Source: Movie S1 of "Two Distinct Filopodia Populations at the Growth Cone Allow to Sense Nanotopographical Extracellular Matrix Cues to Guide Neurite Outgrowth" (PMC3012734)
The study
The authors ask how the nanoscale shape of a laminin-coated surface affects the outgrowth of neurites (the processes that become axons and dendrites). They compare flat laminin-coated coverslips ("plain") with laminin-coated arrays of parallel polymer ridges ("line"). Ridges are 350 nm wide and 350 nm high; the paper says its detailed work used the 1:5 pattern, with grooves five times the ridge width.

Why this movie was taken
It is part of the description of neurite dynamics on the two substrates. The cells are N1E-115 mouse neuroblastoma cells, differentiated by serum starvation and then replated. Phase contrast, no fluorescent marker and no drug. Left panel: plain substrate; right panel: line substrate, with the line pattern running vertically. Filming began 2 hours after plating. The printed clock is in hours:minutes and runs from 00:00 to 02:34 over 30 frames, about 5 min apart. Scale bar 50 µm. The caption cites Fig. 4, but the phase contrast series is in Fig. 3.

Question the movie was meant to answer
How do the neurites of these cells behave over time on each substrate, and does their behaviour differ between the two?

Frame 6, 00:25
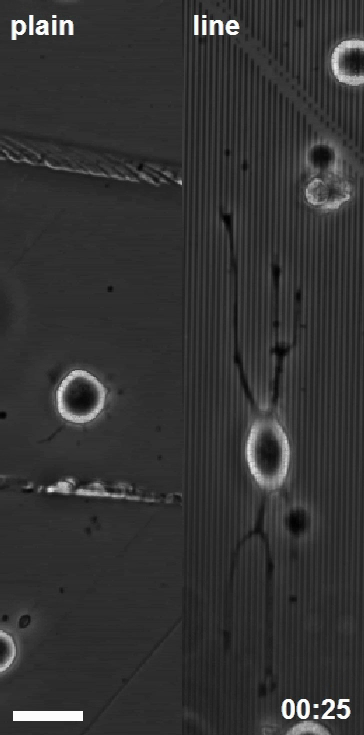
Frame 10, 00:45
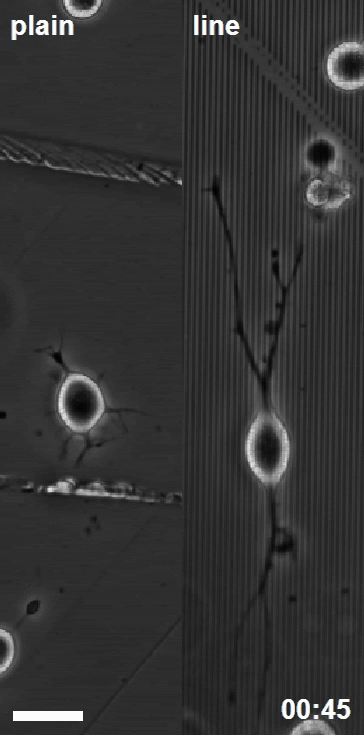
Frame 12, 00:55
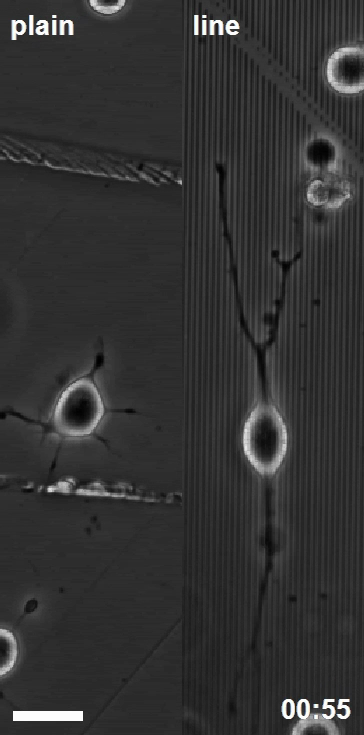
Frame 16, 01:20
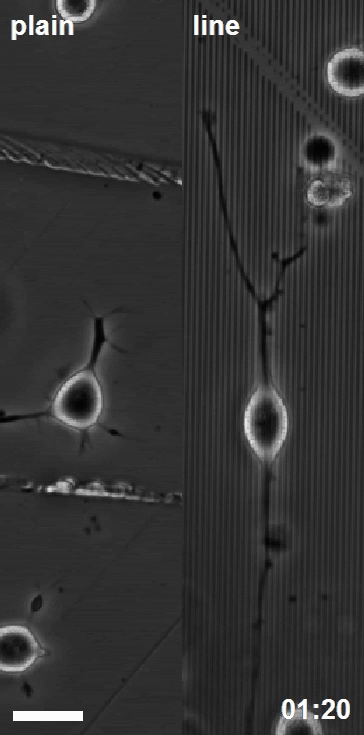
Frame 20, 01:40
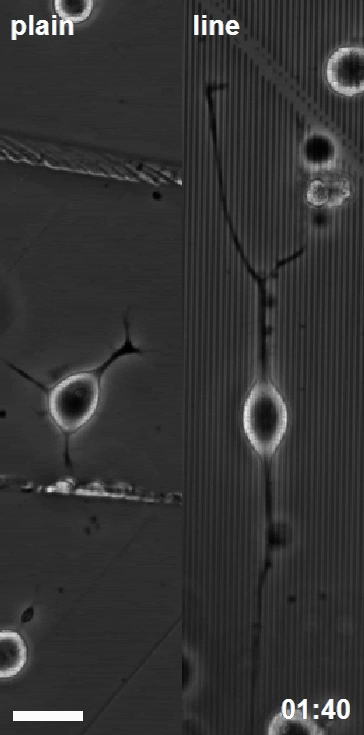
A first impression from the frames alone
The ridge cell goes from several neurites to two opposed trunks by shaft merging, at both ends, rather than by retracting the extra neurites. Seen: the lower shafts share a trunk by about 00:20-00:25 and look like one path by about 01:00-01:20. The upper shafts share a base by 00:45, and the fork then travels to about 80 µm from the soma by 01:59. Most distal tips persist or move little while the forks move. Established: in cultured olfactory axons, shaft adhesion drives zippering and tension opposes it. Inference: ridges hold sibling neurites nearly parallel and close together, so lateral shaft adhesion can merge them and make the cell bipolar. A count of neurites leaving the soma would score this as lower neurite number, although the neurites were fused and not lost. The background describes outgrowth and dynamics, not merging.

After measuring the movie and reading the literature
A neuron's neighbouring branches merge like a zip
In one nerve-like cell on a ridged surface, neighbouring processes join from the cell body outward while most of their tips remain, although one process is also lost by shortening and the only other suitable ridge cell did not do this.

What is missing comes first. Nothing here tests cause: the number of tubes in a trunk, tension, adhesion and frequency over many cells cannot be read from this film. The one comparable second ridge cell does not merge processes, so the ridge count is 1 of 2, and no other opened movie repeats it (0 of 4).

Within the one cell the event is clear. At the lower pole two shafts leave the soma apart. At 00:10-00:15 their bases meet and the junction runs outward 194 px in 50 minutes, while the left growth cone keeps advancing until it leaves the field. The junction passes a bead on the right shaft that stays put. One shaft is laid onto another, across several ridges; a soma process pushed outward is unlikely.

At the upper pole, two right-hand processes share a base from about 00:05 and their junction moves outward. Their common shaft joins the long left neurite at the soma edge at 00:40, and that fork climbs 135 px by 01:59, while the soma follows by about 37 px. In all, 3 of 3 tracked forks travel outward. Fixed debris and distinct frames exclude drift and splicing.

Several results go against the first reading. Tips move far. In one of the three forks an arm shortens and is absorbed, so loss contributes. The soma tapers, and an arch of its edge joins the upper roots, which may start that merging. The upper pole ends as a Y. The scale bar seems twofold wrong, judged by grating period and Fig. 3A, so the fork is probably about 41 µm from the soma edge, not 80.

Coalescence of siblings is the best explanation for this cell; tension as its driver is inferred. Adhering shafts or one fused tube remain open. Two weak tests oppose simple adhesion: the lower trunk is no darker than the right shaft alone, and the upper fork opens to 105°, against 34-60° for olfactory zippers.

A role for ridges is untested. The plain cell in S2 makes a Y by growth-cone splitting that does not zip, but that is one cell.

The paper pictures the upper fork in Fig. 3A; keyword reading found no description of merging. Figs 4-6 and S4 were not opened. Shaft zippering between olfactory axons is established. What is left is its occurrence between processes of one cell on ridges: a known kind, seen once.

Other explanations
1. Soma or hillock cytoplasm pushed outward as one shaft: for, the soma tapers and an arch of soma edge joins the upper roots at frames 7-8; against, the lower fork passes a fixed bead and consumes two existing shafts. About 10% as main cause; may help start the upper merging.
2. Extra neurites lost by retraction: true in part for 1 of 3 forks (middle upper process); not for the lower left or upper left, whose tips advance while in view. Under 5% as main cause.
3. Soma translocation: the upward move of about 37 px shortens the upper trunk and adds only part of the lower one. Under 5%.
4. Growth-cone branching with a fixed junction: seen in the S2 plain cell. Excluded for the lower pair, which has separate roots in frame 1.
5. Drift, splicing or focus: debris fixed, frames distinct. About 1%.
6. Fused single tube with sliding branch point versus adhering shafts: unresolved, about 40% versus 45%; darkness and angle lean to the former, weakly.

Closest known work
Nearest opened: PMC5478281. Axon shafts from olfactory explants zip and unzip by adhesion against tension, without growth cones; mean angle 51°. Same: outward fork travel. Differs: unbranched olfactory axons from explants, whereas here the shafts belong to one isolated neuroblastoma cell on ridges. It cites earlier work on tension moving branch points (Bray 1979; Condron and Zinn 1997; Shefi 2004; not opened). Left as new: only the setting, sibling processes of one cell on ridges, seen in one cell.
Abstracts or openings only, not opened: PMC4699001, the same zippering system; PMC8843091, retrograde zippering in the C. elegans neuropil; PMC11850000, DRG pseudo-unipolarization in vitro, a possible precedent for two processes of one cell on a common stem; PMC4169376 and PMC2959082, sister-branch self-avoidance, the opposite; PMC6232373, nanogroove scoring in SH-SY5Y.

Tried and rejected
The first integrated-darkness test used a temporal-percentile background that included the trunk itself, so its values are not used for either pole. Redone for the lower trunk with before/after backgrounds: it came out against a simple sum of two shafts. The frame 12 lower tracker value is rejected against the image. Row-wise peak detection was swamped by grating stripes at many rows. A third thin lower right process, near a piece of debris, also seems to join the trunk by about frame 10-11 but was not tracked and is not counted. The concern that neurite counts are mis-scored has no counterpart in the passages and figures viewed, which use total length. No further test could be run because all 40 calls were used.

